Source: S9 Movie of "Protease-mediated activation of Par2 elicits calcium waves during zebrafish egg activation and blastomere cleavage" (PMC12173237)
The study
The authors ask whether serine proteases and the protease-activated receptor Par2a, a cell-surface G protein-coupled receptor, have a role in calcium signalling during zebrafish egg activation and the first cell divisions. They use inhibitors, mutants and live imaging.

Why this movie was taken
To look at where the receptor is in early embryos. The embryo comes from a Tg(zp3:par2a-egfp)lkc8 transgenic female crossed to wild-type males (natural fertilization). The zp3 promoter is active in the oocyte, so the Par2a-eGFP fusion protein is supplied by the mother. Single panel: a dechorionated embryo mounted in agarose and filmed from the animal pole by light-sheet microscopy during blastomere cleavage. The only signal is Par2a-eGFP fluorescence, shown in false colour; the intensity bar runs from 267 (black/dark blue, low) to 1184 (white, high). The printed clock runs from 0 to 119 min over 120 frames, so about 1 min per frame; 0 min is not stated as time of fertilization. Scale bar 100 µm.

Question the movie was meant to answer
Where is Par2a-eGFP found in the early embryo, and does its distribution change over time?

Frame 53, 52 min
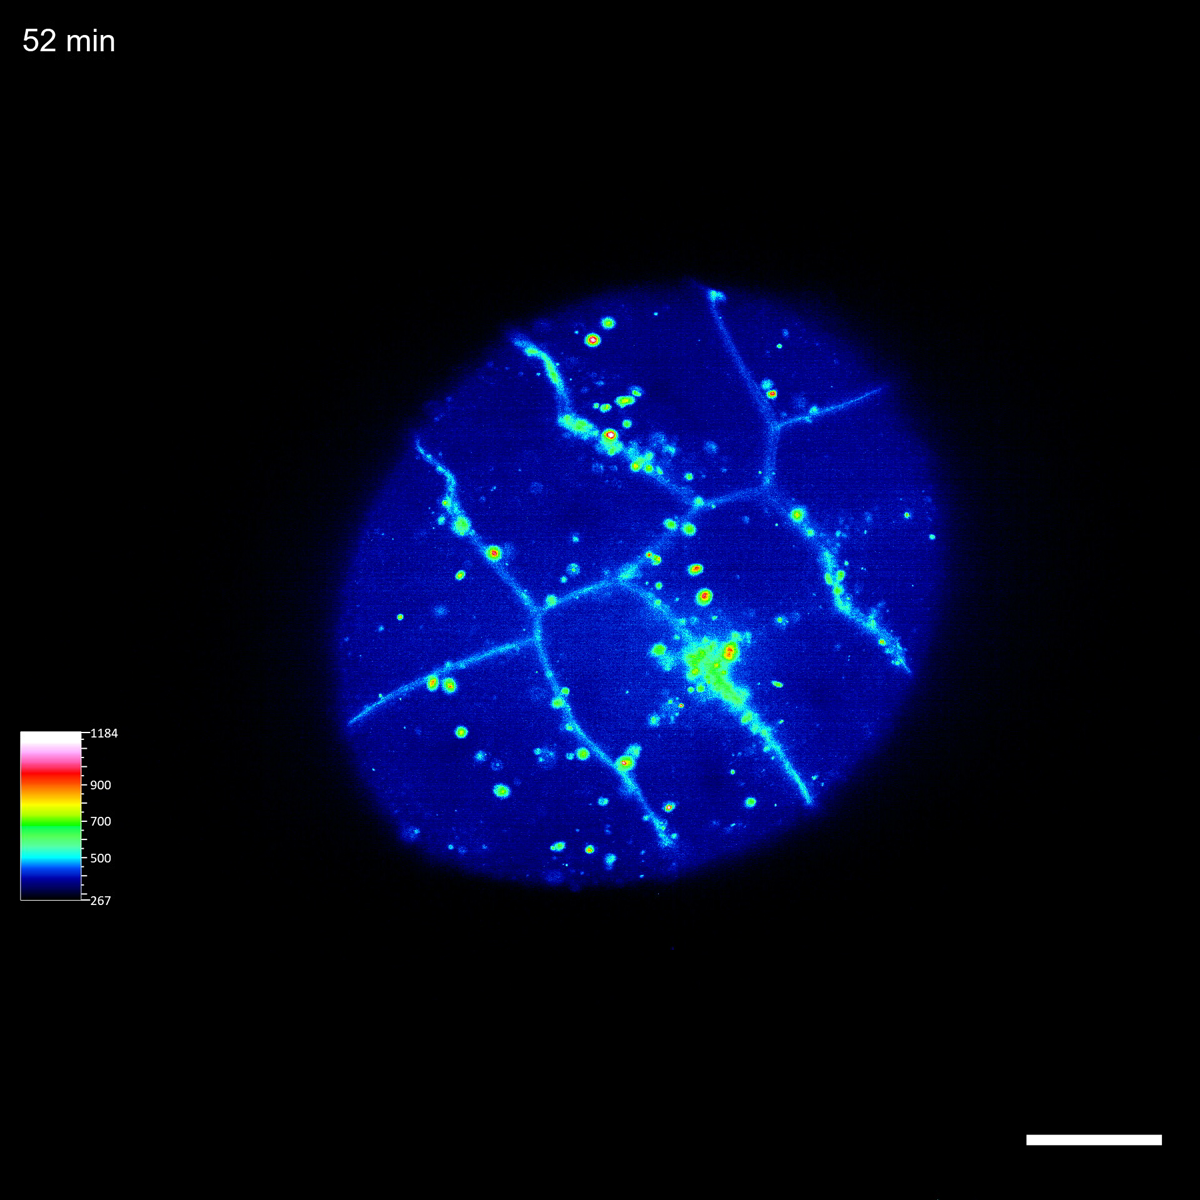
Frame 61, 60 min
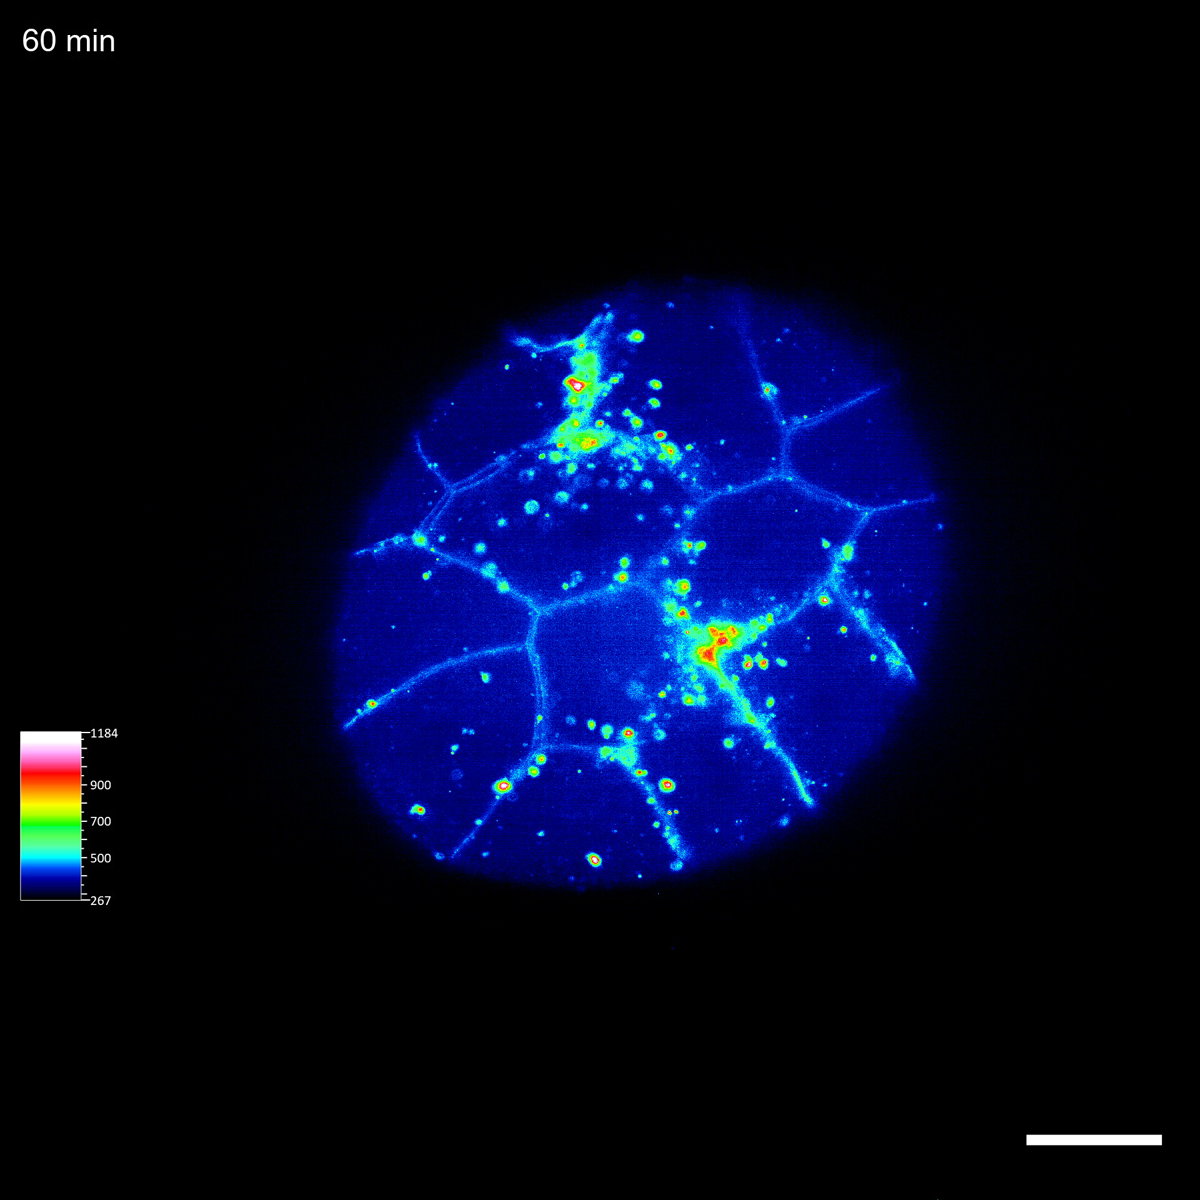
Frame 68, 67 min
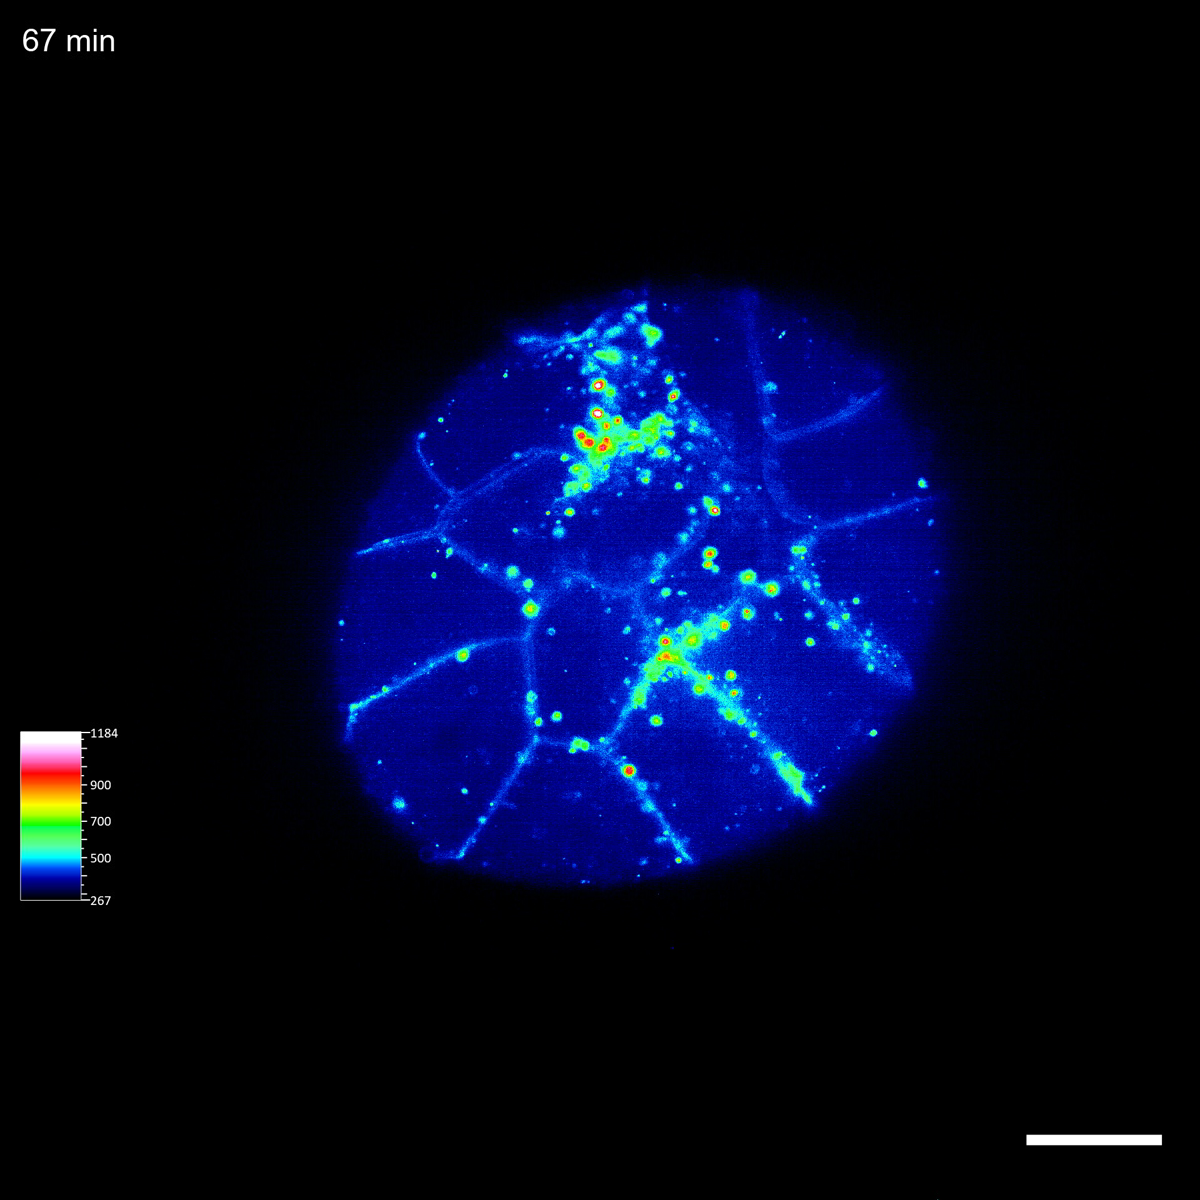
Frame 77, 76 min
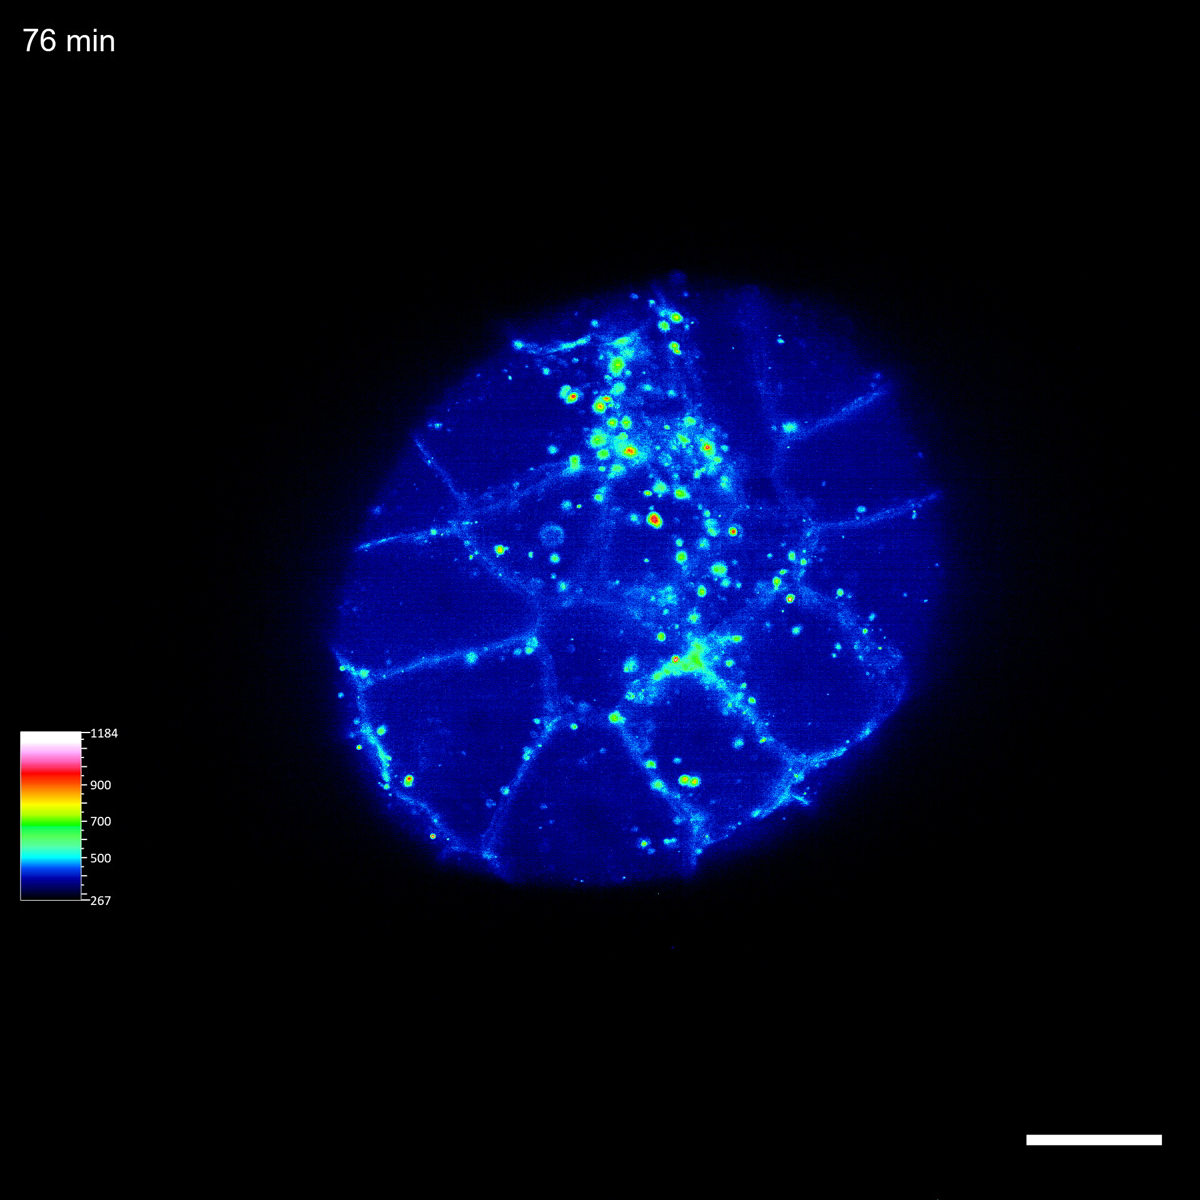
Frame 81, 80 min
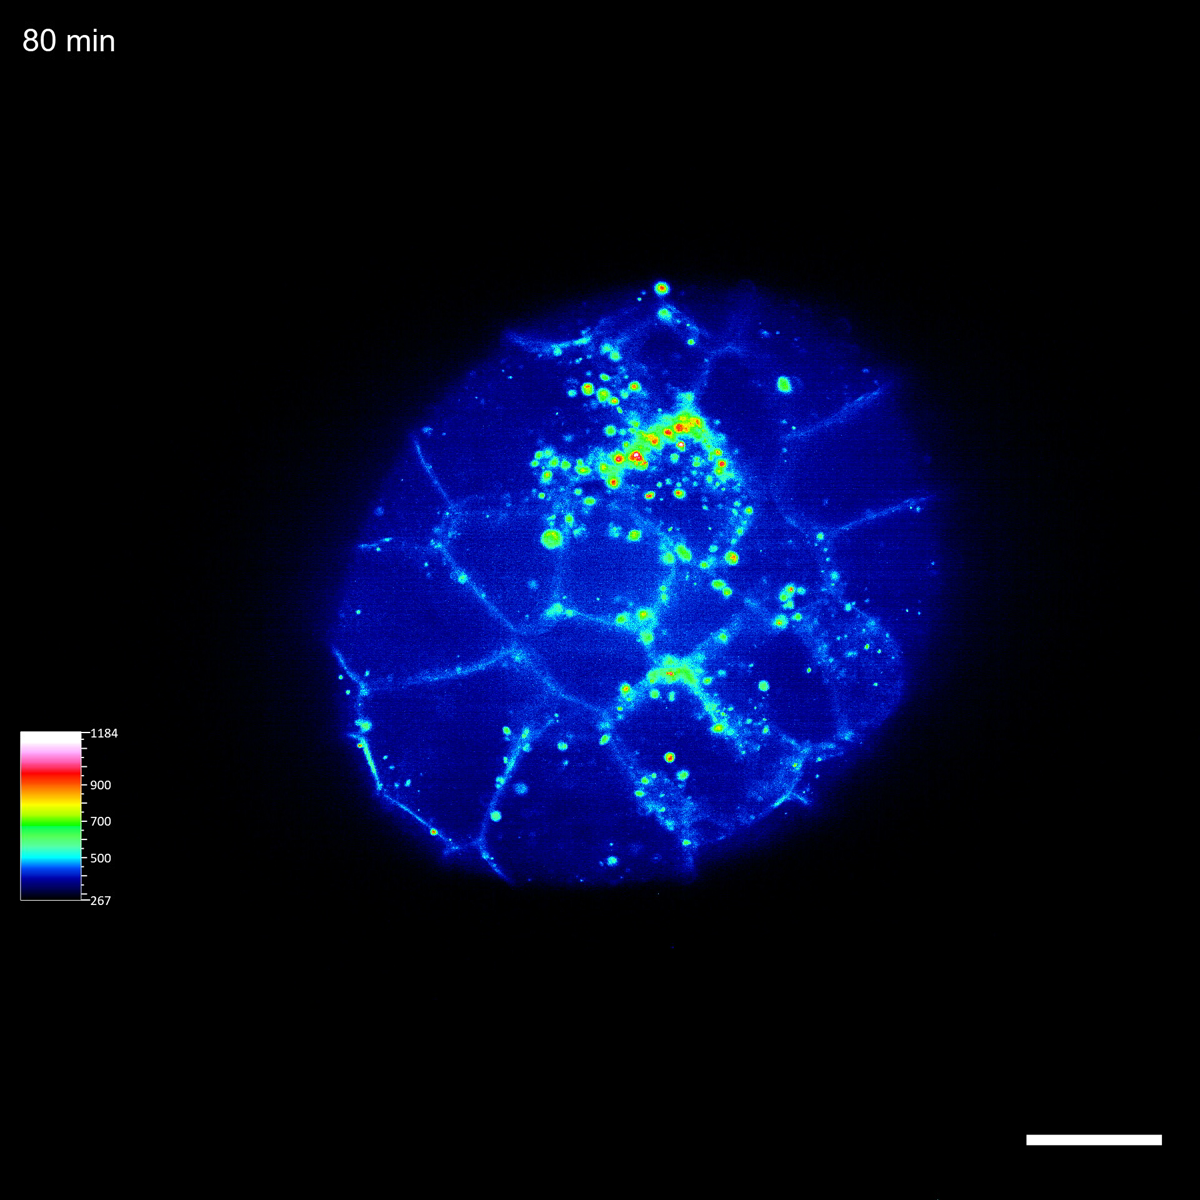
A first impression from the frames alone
Dense Par2a-eGFP body clusters build on the oldest septum and stay with a few cells. Seen: at 47 min bodies are scattered. By 51-57 min one dense patch fills the middle of one first-septum arm and another fills the kink of the opposite arm. Junctions on younger septa gather fewer bodies. One cluster persists as a wedge (85-91 min), then an arc (95-119 min), while most cells hold only scattered bodies. Known: zebrafish germ plasm collects on early furrows and passes to few cells, but it typically compacts at the distal furrow ends. The straight-arm patch is mid-arm, so it does not match simply. Inference: old furrow membrane or its microtubules may capture receptor-bearing vesicles and give some lineages more receptor. Section depth is the main rival.

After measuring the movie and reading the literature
Receptor specks cluster at a few cell boundaries
In one zebrafish embryo, specks carrying a fluorescent receptor build up strongly at two spots on the oldest cell boundary during the fourth division; one spot then fades, while the region of the other stays the brightest for about an hour, but whether particular cells inherit more receptor is untested.

The tests that matter most for inheritance cannot be run: there is one embryo, one view, no volume, no lineage totals, no second marker and no non-transgenic sibling. One test I could run came out against a simple rule.

The two patches are real in the pixels. Body signal in a 33 µm disc on the SE arm of the first septum rises from 5 at frame 45 to 91 at frame 57, and at the NW kink from 4 to 50 by frame 63; three comparable third-septum sites never pass 17. This holds at four thresholds, and repeated frames or saturation do not explain it.

What draws bodies there is open. It looked as if they mark each coming division plane. I measured 12 new planes against random bands: 3 of 12 were enriched before a continuous membrane line, one of them narrowly, and none of the 6 fourth-division planes. The clearest case is the third-division SW cell, where a row of bodies appears several minutes before the line. The SE patch later lies along the new septa, but whether bodies prefigured those septa is not established. So bodies gather at some furrows, mostly central ones, not all.

Preference for the oldest septum is neither shown nor excluded. In the fourth cycle 2 of 2 first-septum arms lead over 0 of 3 third-septum sites. A dense cluster also forms on the second septum in the third cycle (26% of body signal at frame 43, gone by 51), but planes in that cycle never meet the first septum.

Persistence holds for one region of two. The SE window falls from 132 to 5 by frame 120. The NW window dips to about a third at frame 75, rebuilds by 87 and then holds 67-79% of visible body signal. Whether these are the same bodies, or lie inside the cells under the arc, was not tracked.

Depth is the main limit. Total body signal nearly triples between frames 49 and 57 without depletion elsewhere, so material enters view or brightens.

The paper says only that Par2a-eGFP is at furrows and membranes; Fig 3 shows calcium only. The authors tell reviewers the fusion does not rescue, so the bodies may be mis-sorted protein. S8 shows few such bodies but is a weak control.

Nearest known: lipid droplets and germ granules collecting at zebrafish furrows. What remains new is the Par2a-eGFP label and its uneven pattern in a single embryo. Mechanism, microtubule transport included, is untested inference.

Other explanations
1. Section depth (about 50% likely to contribute substantially). For: body signal nearly triples without depletion elsewhere; NW membranes look tilted and overlapping; the paper does not say whether S9 is a projection. Against: the SE patch builds smoothly over 8 min at stable embryo area; the NW cluster survives the frame 89 jump.
2. Capture by the oldest septum (about 25%). For: 2 of 2 first-septum arms against 0 of 3 third-septum sites in the fourth cycle. Against: the row in the SW cell forms with no visible septum; the SE patch disperses. The third cycle is not a fair test, because its planes meet only the second septum, so this rival is not excluded.
3. Germ plasm or passengers on it (about 10%). For: granules move to furrows and go to few cells. Against: germ plasm compacts at distal furrow ends in early cycles; this patch is mid-arm and transient. No marker.
4. Lipid droplets, yolk or other autofluorescent granules (about 15%). For: droplets accumulate near furrows. Against: few bodies in S8 (weak control).
5. Aggregated or misrouted fusion protein (about 35%, compatible with the best reading). For: the fusion does not rescue and the authors suspect the eGFP disrupts signalling.
6. Material between cells at corners (about 15% for the late arc). For: the arc outlines a cell border. Not separable here.

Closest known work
Nearest opened: PMC4650301 (passages): lipid droplets accumulate near zebrafish furrow sites and change with the cleavage cycle; its introduction cites beta-catenin-bearing granules near furrows. Same: granules at furrows. Left as new: Par2a-eGFP on such bodies and the uneven mid-arm patches, in one embryo.
PMC12130248 (passages): Buc/Rbm24a granules move to furrows by kinesin-1 and fuse at four distal points in the first two cycles; large aggregates go to few cells. Differs: RNP cargo, distal site, stage.
PMC3630083 (passages): germ plasm at astral microtubule tips on both sides of furrows. Differs: cargo, distal position.
PMC2686166 (passages): furrow microtubule array, suggested local exocytosis, vasa RNA at distal ends.
PMC8414583 (passages): live Buc-EGFP, four distal masses.
PMC6001370: not in the open collection, not read.

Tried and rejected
Tests that went against me: 'bodies mark every forming plane before its membrane' failed, 3 of 12 planes. The files of bodies I saw by eye beside the SE patch at frames 50-53 were not supported by the band test on the SW-going plane (27th-57th percentile over frames 50-56, fixed band). My first argument that the third cycle refutes an old-septum preference was withdrawn, since third planes do not meet the first septum.
Rejected: threshold artefact, repeated frames and saturation, rearrangement of visible bodies only.
Could not be run: per-cell totals and lineage (overlapping cells, no volume), other embryos, germ plasm, endosome or microtubule markers, non-transgenic sibling, depth. Ten searches found no report of clustered Par2a at zebrafish furrows, which covers only the open collection.

